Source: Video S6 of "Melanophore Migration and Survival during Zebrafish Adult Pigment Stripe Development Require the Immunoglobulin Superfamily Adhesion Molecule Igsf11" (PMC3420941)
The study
The authors ask how the adult stripes of zebrafish form during the larval-to-adult transformation, using seurat, a mutant with an abnormal adult pigment pattern. They compare the behaviour of pigment cells and their precursors in wild-type and mutant fish.

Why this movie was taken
It is a wild-type reference for that comparison, and a cropped detail of a wider view (Video S5). A trunk explant from a Tg(mitfa:GFP) larva (7.0 mm standardized standard length) was kept in culture on a membrane and imaged by epifluorescence. Shown in grey, bright signal is GFP driven by the mitfa promoter, marking presumptive melanophore precursors and other cells of the pigment lineage. Single panel; each frame merges a z-stack of 10-15 planes 4 µm apart. The methods give 30 min intervals for 18-26 h, but the file has 73 frames, so the real time per file frame is unsure. No clock or scale bar is visible in the frames seen. Red and yellow arrows were added by the authors to point out individual cells.

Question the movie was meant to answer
What do individual mitfa:GFP+ cells do over time in wild-type tissue, in position, shape and persistence?

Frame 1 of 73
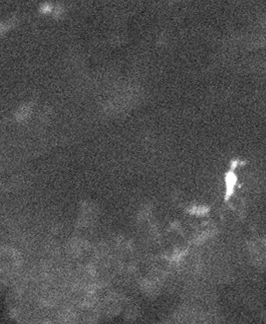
The trunk skin of this larva is partway through building its adult pigment pattern. In zebrafish, adult melanophores come largely from neural crest-derived precursors that persist near peripheral nerves and ganglia; during the larval-to-adult transformation these cells divide, travel to the hypodermis beneath the epidermis, then melanize and settle into stripes [PMC3098192]. Mitfa is the transcription factor that commits cells to the melanophore fate and is also expressed in other pigment-lineage cells, so mitfa:GFP reports promoter activity and not finished pigmentation. The movie tests how wild-type precursors move, change shape and survive, as the baseline for seurat.

At the start, labelled cells are sparse, with wide unlabelled tissue between them. One strongly GFP+ cell has a compact, elongated body, tapered at one end and drawn into a short, bent process at the other, with a small side projection or fragment beside it. That polarized form suits a motile precursor, though a single frame cannot show movement or direction. Close to its tapered end lies a dimmer, oval cell without clear processes. Beyond that, hazy patches and streaks merge into a band along a row of already melanized, dark melanophores at the field's edge. The faintest patches need not be precursors: xanthophores autofluoresce weakly in the GFP channel and iridophores reflect light [PMC3098192].

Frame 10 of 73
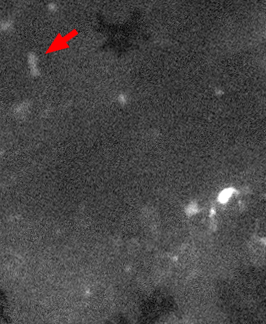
Two GFP+ cells behave differently here. The cell marked by the authors' arrow is migrating: it starts beside a similar small cell near the edge of the field, leaves that neighbour behind, and travels several body lengths in a fairly steady direction, alternating between rounded and elongated along its path. That suggests cycles of extension and contraction, though the cue guiding it is not visible.

The brightest cell is remodelling more than travelling. It rounds up, lengthens again, then curves, sending out and partly withdrawing thin processes at both ends; its body ends less than a cell length from its start. It may be probing the surrounding tissue through protrusions driven by actin. Its dim neighbour stays put and becomes rounder, so closeness has not made them move together.

A dark patch emerges, compact at first and then star-shaped, probably a melanophore whose melanin masks background light and disperses into its arms. Focus also changes early on, so its appearance is not evidence of new differentiation.

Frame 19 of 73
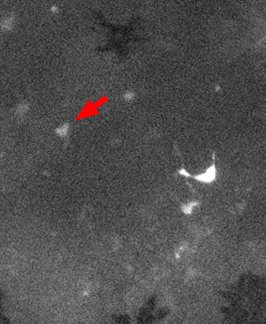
The brightest GFP+ cell switches from remodelling in place to moving. It first stretches toward its dim neighbour until the two appear to touch, then sends thin, branched processes out on the far side. Its body lengthens and bends along this new axis, the rear comes away from the neighbour, and the cell ends about a body length away, curved between two long processes. This order, protrusion, body shift, then rear release, fits mesenchymal crawling, probably driven by actin at the front and contraction behind. Contact might have helped repolarize the cell, but the projected image cannot prove they touched. The neighbour stays put, ending bent with a short projection.

The arrowed cell keeps its heading for about three elongated-body lengths, fastest midway and slower later. It changes between long and compact forms and passes a faint GFP+ cell without stopping. Nearby labelled cells hardly move, so this is individual migration, not tissue drift.

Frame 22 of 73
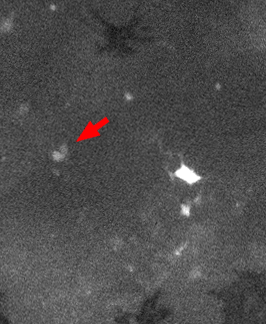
The brightest GFP+ cell completes another crawling step by drawing its body into its leading end. It begins as two lobes joined by a narrow neck, with most of its volume in the trailing lobe. The neck then thickens, the trailing process withdraws, and the cell shortens into a compact, angular body near the former smaller lobe. This suggests that actomyosin contraction pulls the cell contents, probably including the nucleus, forward while the front stays anchored. Ahead of it, a faint, branched process lengthens as the rear retracts, so the cell may already be probing for its next step.

The dim neighbour extends an arm toward this cell, then contracts, leaving a faint patch at the arm's end. The patch could be joined by a strand too thin to resolve or be a shed fragment.

The arrowed cell keeps migrating, elongating and then becoming compact and two-lobed as it nears a faint GFP+ spot. Two lobes alone do not show division. The star-shaped melanophore stays in place.

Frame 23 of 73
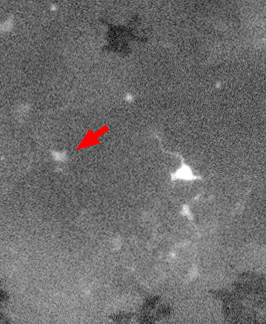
The brightest GFP+ cell pauses its forward movement and reshapes around three anchored corners. Its angular body becomes a triangle: the lower edge pulls in while the two side tips stay almost in place, and the short process on one side thickens. The third corner now runs continuously into the thin, kinked process ahead, more than a body length long. That process reaches about as far as before, so it has probably filled or come into better focus, not grown. Holding several tips under tension would let actomyosin contraction reshape the cell before one adhesion wins and sets the next direction, but this is a guess.

The dim neighbour lengthens on the side facing away from this cell, while the patch at its former arm's end remains separate.

The arrowed cell hardly advances, and its two lobes merge into one compact body, which weakens any case for division. The melanophore's arms look shorter and sharper, but focus and background also changed, so pigment aggregation is uncertain.

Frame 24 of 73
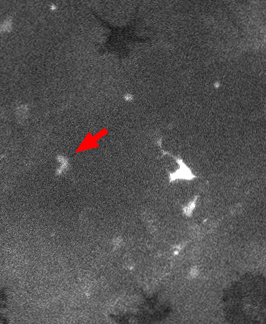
The brightest GFP+ cell starts to commit to its leading process. The base of that process widens into a thick arm and the adjacent body edge turns concave, while the opposite side tip shortens slightly and the remaining corner holds. Cytoplasm is probably being pushed into the leading arm by contraction between adhesions. The thin, kinked part beyond it reaches no farther, so the cell is filling an existing path; sharper focus alone would not hollow the body edge.

The dim neighbour now has a continuous arm reaching the former site of the separate patch, and its far-side extension is gone. This favours a thin connecting strand over a shed fragment, with the cell repolarizing toward the brighter one.

The arrowed cell lengthens into a bent form covering where the faint spot beside it lay. The spot may have been part of this cell, or the two may now overlap. The melanophore's arms look long again, which argues against sustained pigment aggregation.

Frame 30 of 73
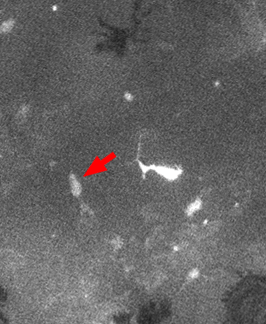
The brightest GFP+ cell changes direction by letting protrusions compete, so my earlier reading that it was committing to its first leading process was wrong. It first pushes a stout arm out of its rear corner, whose tip comes close to the end of the dim neighbour's arm, and soon pulls it back. A knob on another corner then grows into a branched process while the first leading process is still present. The first thins, shortens to a stub and is absorbed, and the new one thickens into a neck. The body stretches along this axis and shifts about half its length. The winning process probably gained stronger adhesion, letting actomyosin tension pull in the losers. Its forked tip, with one long, thin branch, suggests renewed probing.

The arrowed cell puts out a thin process away from the star-shaped melanophore, and its body follows by about one cell length, fastest at the end. A faint extension still lies ahead, so protrusion precedes movement here too.

The dim neighbour draws in its thick arm and becomes oval, but a faint thread at that end still reaches toward the brighter cell's rear, so its polarity weakens without clearly being lost.

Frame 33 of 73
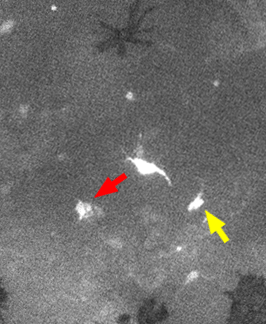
The brightest GFP+ cell completes the step its winning protrusion began. The neck fills until the body is a broad wedge, then the body settles over the former fork while the old rear narrows to a tail. The move is about half to one body length, with most of the shape change early. Contraction behind a firmly anchored front probably drives this transfer. The tail ends bent toward the dim neighbour, away from where the old rear lay, so it is probably not just a passive trailing strand; it may be a newly positioned process.

The red-arrowed cell follows the same cycle. It fills the faint extension that lay ahead, stays stretched, then abruptly pulls in its rear and ends compact, about one cell length on, beside a hazy GFP+ patch.

The dim neighbour, now yellow-arrowed, keeps a thin process at the same end as its former arm. At first a faint strand trailing from the brightest cell's rear runs to the tip of that process, so the two cells may have been touching; the strand is then lost as the brighter cell moves on. The yellow-arrowed body barely moves and keeps a smooth outline.

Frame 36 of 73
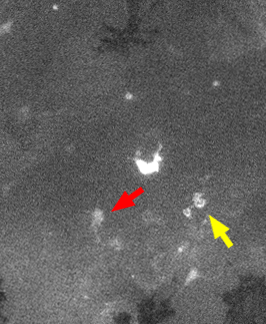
The yellow-arrowed cell breaks up into two unequal bodies. Its smooth oval becomes lumpy and dimmer, a lobe pinches away on the side facing away from its thin process, and it ends as a larger and a smaller ring-like body barely joined. The ragged outline, unequal sizes and hollow look suggest blebbing and fragmentation, probably the start of apoptosis. Unequal division is still possible, and focus drift could exaggerate the rings; later persistence of the pieces would decide.

The brightest GFP+ cell stays in place and repolarizes. The tail toward this neighbour is withdrawn early, so it did not become a new front. A process on the opposite side sharpens, then collapses to a stub, while a new one grows from the adjacent corner, leaving a crescent-shaped body: another competition between protrusions.

The red-arrowed cell shifts into the hazy patch beside it, which was probably its own extension, then elongates and sends a faint process away from the melanophore. Its dimming may reflect depth.

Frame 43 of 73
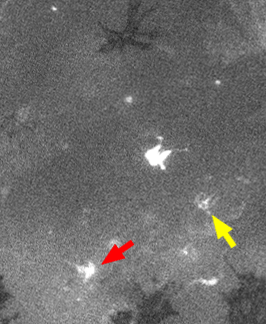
The yellow-arrowed cell is most likely dying. Its smaller body holds through just over half of the interval and then vanishes, while the larger becomes a ragged cluster of hollow pieces and flecks. Two daughters would be expected to recover smooth outlines and persist, so this weakens unequal division and favours apoptotic fragmentation. The lost piece may have been engulfed, but no phagocyte can be identified.

The red-arrowed cell keeps migrating. It stretches, slides past a hazy patch that stays behind as a separate structure, then swings its long axis onto a new heading, oblique to its old course, and contracts into a compact body with short processes. It brightens abruptly around the turn as other specks brighten too, so focus or depth can explain this without raised mitfa promoter activity.

The brightest cell resolves its crescent into two arms forming a V, then its body moves almost half its length into the space between them. New thin processes follow, including one long filament, so it is still probing.

Two other cells change. A small GFP+ cell near the melanophore row, static until now, stretches and crawls most of a body length. Next to a dim GFP+ cell that the red-arrowed cell passed earlier, a faint, branched dark patch is now visible. It is probably a melanophore gaining melanin, because the star-shaped melanophore has not darkened with it as a better focus would predict.

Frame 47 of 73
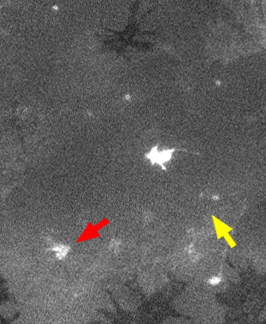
The yellow-arrowed cell nears the end of its disappearance. Its remaining body persists as a ragged, hollow cluster, brightens briefly along one edge, thins, then in the last step falls to two small flecks. Nearby GFP+ cells stay visible, so focus or bleaching alone is unlikely, and unequal division is now hard to sustain. Apoptosis followed by engulfment would fit, though GFP leaking through ruptured membranes is also possible; no engulfing cell is visible.

The red-arrowed cell turns again, by roughly a right angle. It leaves the oblique course it had just taken toward the melanophore row and curves away from that row. It elongates, sends a thin process ahead of a compact body, then shifts the body forward, fastest midway, and ends irregular and more than a body length on. Its hazy neighbour stays behind.

The brightest cell stays in place: its knobbed process shrinks back and its V fills in, while the long filament extends, then holds. It is probably consolidating while still probing, without yet committing its body to that direction.

The small cell beside the melanophores draws itself into a compact body and, at the end, raises a thin process at a new angle. Near it the arms of one melanophore lengthen and resolve, perhaps by growth or by melanin spreading into them, though focus may add to this.

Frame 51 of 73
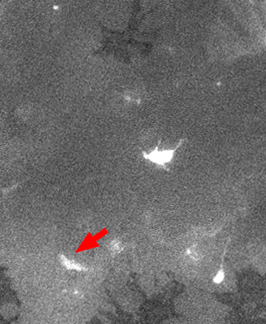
The yellow-arrowed cell is now gone: its last flecks are lost in the first step and nothing reappears there, although nearby GFP+ cells remain visible. This supports death and clearance over division, but GFP loss alone cannot separate engulfment from membrane rupture.

The red-arrowed cell turns again. It bends into an arc with thin processes at opposite ends; the one nearer its former front shortens, while the other lengthens toward the melanophores at the field's edge. In the last step the body straightens and shifts into that process, by about half to one body length. Competing protrusions probably reset its polarity, as in the brightest cell.

The brightest cell still holds its position. Its long filament is replaced by a short, knobbed process that thins and swings to a new angle, so that probe did not become a front.

Beside the melanophores, the small GFP+ cell extends the thin process it had just raised until it is longer than the body, which becomes teardrop-shaped along the same axis. It has polarized on this axis but barely moved since its earlier short crawl.

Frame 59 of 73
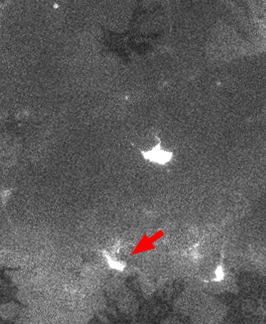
The red-arrowed cell follows through on its turn, doubling back toward the hazy neighbour it had left behind. It elongates, rounds up, then stretches again with a tapered front, travelling about one and a half to two body lengths along the border of the melanophores. It then draws back slightly and stalls beside the neighbour, extending an arm toward it and forming a V with the hazy signal. Contact may have slowed it, but the merged planes cannot show that the cells touch, and a patch this faint and still could be an autofluorescent xanthophore and not a GFP+ cell. The red-arrowed cell's persistence on each heading, broken by reversals, argues against one fixed directional cue.

The small cell beside the melanophores tests its long process without committing: its body shifts partway into it, then falls back, while that process fades and a new one grows sideways along the pigment. Adhesion at the first tip was probably too weak to hold.

The brightest cell stays anchored. Its upright process branches, hooks over and shrinks before a thin one returns, while the body broadens into a boat shape: probing continues without translocation.

Across the field, the branched dark patch beside the dim GFP+ cell darkens further, as expected if a new melanophore is still filling with melanin.

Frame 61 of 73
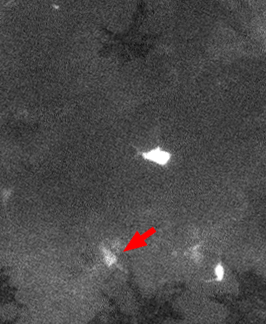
The red-arrowed cell stays stalled beside its hazy neighbour and gives up the V: its solid arc dims sharply in the first step, then shortens into a faint, compact body with a thin process trailing from the end away from the neighbour. It has not fragmented as the yellow-arrowed cell did, so death is not indicated. Small GFP+ specks elsewhere fade too, so focus probably explains part of the dimming; the cell may also have moved deeper, and neither requires lower mitfa promoter activity.

The brightest cell shifts its probing to another side without moving off. Its upright process shrinks to a small peak, while a process from the tapered end lengthens and then blurs, and the body narrows into a wedge pointing that way. This could be a new polarity, but earlier probes here often failed.

The small cell beside the pigment loses sight of its long upright process and keeps the sideways one, its body barely displaced.

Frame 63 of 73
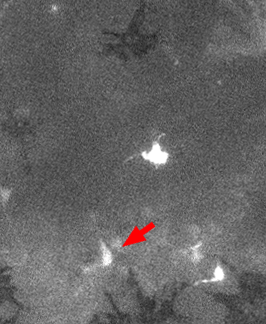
The brightest GFP+ cell returns to probing on several sides, so the wedge shape I offered as a possible new polarity did not hold. The wedge's tapered end turns blunt, although its thin process straightens and reaches about a body length out. Meanwhile the upright peak swells into a lobe, then sends out a fine, hooked filament, and a short spike appears on the opposite side. The body stays in place, probably because no single adhesion yet outpulls the others.

The red-arrowed cell stays stalled but regains a distinct outline, lengthening into a rod and then brightening into a body with one tapered end. Some other specks recover a little too, which supports focus or depth as the cause of its earlier dimming. Its former thin process fades as a faint one shows from the opposite side of its base, perhaps a new probe.

The small cell beside the pigment roughly doubles its sideways process, mostly in the last step, without moving its body; better focus may exaggerate the gain.

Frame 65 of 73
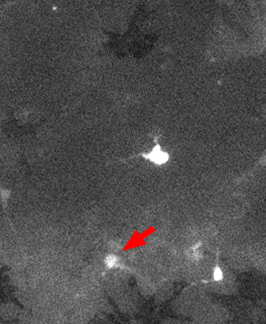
The brightest GFP+ cell is narrowing its probing to one side. Its blunt end tapers, forks briefly, then carries a single faint process that roughly doubles its reach to about one and a half body lengths. The opposite spike disappears and the hooked upright filament shortens to a small branched tuft. The body becomes a teardrop but barely moves, so adhesion at the new tip has probably not yet drawn it forward, and earlier probes here often failed.

The red-arrowed cell rounds up beside its hazy neighbour. Its tapered end is pulled in first, then a thin process lengthens toward the pigmented patches while the one on the opposite side shrinks to a speck. This looks like a reset of polarity, with less than a body length of displacement.

The small cell beside the pigment also changes axis: its body lengthens upright, a thin upright process is visible again, and the sideways one thins to a beaded strand. Weaker focus could explain some of that thinning.

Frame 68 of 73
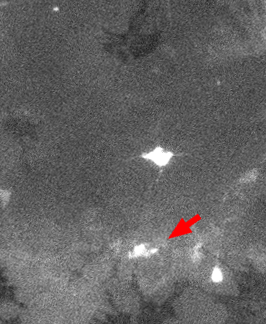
The red-arrowed cell ends its stall and migrates away from its hazy neighbour, so its rounding up was a pause before repolarizing. It becomes angular with a broad process, stretches into a wedge as it makes most of its advance, then slows, ending as a brighter body with a knobbed front and short tail. It moves about two rounded-body diameters, alongside the pigmented patches and not into them, so the thin process toward them did not set a course straight in. The neighbour stays behind; any contact was temporary.

The brightest cell did not keep narrowing its probing to one side. Its long process thickens at its base, then shortens, and the upright tuft is lost. A beaded filament appears below and partly fades, while a fine one emerges opposite the old process. The body becomes four-cornered but stays put, probably held by balanced adhesions.

The small cell beside the pigment loses sight of both processes without moving; weaker focus may hide them. Beyond it a dim, elongated cell has entered the field and lies obliquely, with a ragged front pointing toward the melanophore row.

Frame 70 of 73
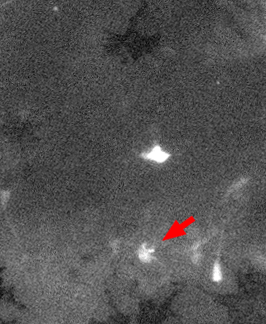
The red-arrowed cell pauses after its advance and draws its body together. The end opposite its knobbed front pulls in first, while the front edge stays nearly in place. The cell then becomes small and compact, with several short prongs fanned out on the front side and a faint strand running obliquely toward the pigmented patches. Rear contraction against a held front, followed by renewed probing, would explain this. Its signal above the surrounding tissue hardly changes, since the whole field darkens with it, and the outline does not suggest fragmentation.

The small cell beside the pigment shows its upright process again, and its body narrows into a teardrop along that axis. The process probably persisted or quickly regrew; its base barely moves. The dim, elongated cell that entered beyond it moves obliquely toward the melanophore row.

The brightest cell remains anchored. Its lower beaded filament shortens and disappears, the side process thickens briefly and then shrinks, and the upper corner peaks, leaving a roughly triangular body. Weaker focus may hide fine filaments, but still no probe has drawn the body forward.

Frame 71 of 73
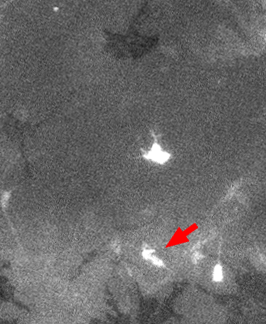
The red-arrowed cell chooses among its probes and pushes its body into one of them. The faint strand that ran obliquely toward the pigmented patches becomes its new long axis: the compact body stretches into a rod along it, with a tapered tip and a fine extension still ahead. One of the other prongs remains as a short side spur and the rear barely moves, so this is the extension half of a crawling step, before rear release. The cell looks brighter mainly because the whole field does, so nothing points to raised mitfa promoter activity. Its intact outline further argues against death.

The brightest cell stays anchored while a thin, forked process stands out from its upper corner. A haze lay there before, so the process may have come into focus, not newly grown.

The small cell beside the pigment keeps its upright process, but its teardrop body becomes blunter, probably drawing back from the process base without giving up the attachment.

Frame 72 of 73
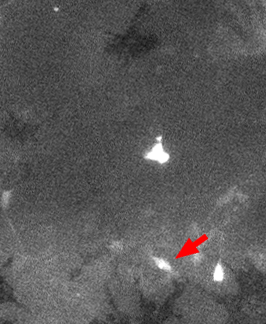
The red-arrowed cell completes the crawling step that its extension began by releasing its rear. The forked back end and side spur are pulled in, and the rod shortens into a spindle centred near its former leading half, with a tapered tail behind and a faint haze ahead. The rear advances more than the front, and the body's centre shifts by roughly half a body length, as expected if actomyosin contraction draws the cell toward adhesions at its tip. The heading is still toward the pigmented patches. Its apparent dimming follows a darker field as a whole, so it does not indicate lower mitfa promoter activity.

The brightest cell stays anchored, and its forked upper process is reduced to a short neck with a knob, while the spiky side corner smooths to one point. The knob stays bright, which suggests real retraction of the process, though fine branches could be lost to blur.

The small cell beside the pigment tapers again toward its upright process, still without moving, so the blunting seen just before was brief.

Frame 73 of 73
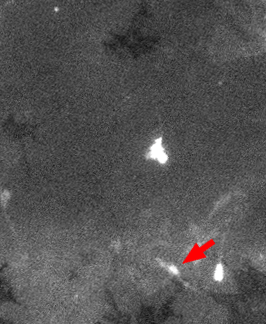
The red-arrowed cell begins another crawling step on the same heading. Most of its volume gathers near its former front, while the rear thins into a tail that has hardly moved, so the body has advanced before the tail is released. A fine process now reaches more than a body length ahead, toward the pigmented patches. Haze lay there before, so part of its apparent growth may be better focus.

The brightest cell fills the neck below its upper knob, making knob and body one peak, as its side corner dims and turns ragged. Cytoplasm is probably shifting toward the upper attachment, but the body remains anchored.

The small cell beside the pigment keeps its upright process while its body blunts again, without travelling. Beyond it, the dim, elongated cell that entered late has advanced about a body length from where it first stood clear of the edge, toward the melanophore row.

The movie ends with these wild-type cells differing in behaviour and fate: one migrates persistently with turns, others probe in place, the yellow-arrowed cell fragmented and disappeared, probably by death, and a dark, branched cell beside a dim GFP+ one has probably melanized during the movie.

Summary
Wild-type mitfa:GFP+ pigment-lineage cells act individually in this explant. They extend several processes, keep some, and pull the body toward one, probably through actin-driven protrusion, adhesion and actomyosin contraction. Times are frame numbers, because the real interval is unsure.

The brightest cell remodelled near its start (1-13), crawled about three body lengths (14-32), shifted about half a length back (36-43), then stayed anchored while still probing (44-73). The red-arrowed cell migrated through most of the movie. It turned obliquely at 40, swung by roughly a right angle at 43-47, doubled back by 51, stalled beside a hazy neighbour (58-65), then left it and travelled alongside, later toward, the melanophore row (66-73). The yellow-arrowed cell reached toward the brightest cell, broke up from 34, was reduced to flecks by 47 and was gone by 48, probably by apoptosis and clearance. A small cell crawled about a body length (41-46), then held its place beside the melanophores while changing processes. A dim, elongated cell entered from 64 and moved toward the melanophore row. A branched dark cell emerged beside a dim GFP+ cell from about 31-37 and darkened to the end, probably a newly melanizing melanophore. No clear division was seen.

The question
The movie answers this partly. In position, cells range from a long-distance migrant (red arrow; 24, 47, 65, 73) to one that crawled and then stopped (brightest; 1, 24, 47, 73). In shape, both cycle between elongated, branched and compact forms, and processes often fail. In persistence, both remain to the end, whereas the yellow-arrowed cell fragments and vanishes (34-48) while nearby cells stay visible.

It cannot give rates of movement or death: there are few cells, no scale bar and uncertain timing. Focus changes obscure fine processes, GFP does not show final fate, and faint, still patches may be autofluorescent xanthophores [PMC3098192]. In the seurat detail (Video S8) the red-arrowed cell stays near its place and the three yellow-arrowed cells break up and vanish, but one cropped field of each cannot compare frequencies.

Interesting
1. The brightest cell stopped crawling by about 44 but kept probing. It may be settling before differentiation, or have lost traction in culture; explants slow such cells by about 22% [PMC3098192]. Confidence that it stopped is high; in the cause, low. Test: follow it longer for melanin, with a late melanophore reporter such as tyrp1b, alongside F-actin and adhesion reporters.

2. The red-arrowed cell doubled back, stalled beside a neighbour, then ran along the melanophore row (48-73). Contact or local melanophore signals might steer it, or the route could be chance. Confidence is moderate in the path, low in guidance. Test: ablate the neighbour or the melanophores and compare tracks across many cells.

3. The yellow-arrowed cell began to fragment at 34, just after a faint strand between it and the brightest cell was lost (31-32) and as that cell pulled in its tail (33-35). Loss of contact could favour death, but coincidence or culture stress is as plausible, although survival in 24 h explants was not grossly different from intact larvae [PMC3098192]. Confidence is fairly high in death, very low in the link. Test: image a caspase reporter and a macrophage reporter such as mpeg1, and ablate neighbours.

4. The new dark cell gained contrast while the star-shaped melanophore lost it, so focus alone is unlikely. Differentiation of mitfa:GFP+ cells has been filmed in such explants [PMC3098192]. Confidence is fairly high in melanization, low that the dim GFP+ cell itself melanized, since some GFP stays beside the dark body. Test: photoconvert the GFP+ cell with mitfa:Eos and follow its melanin.

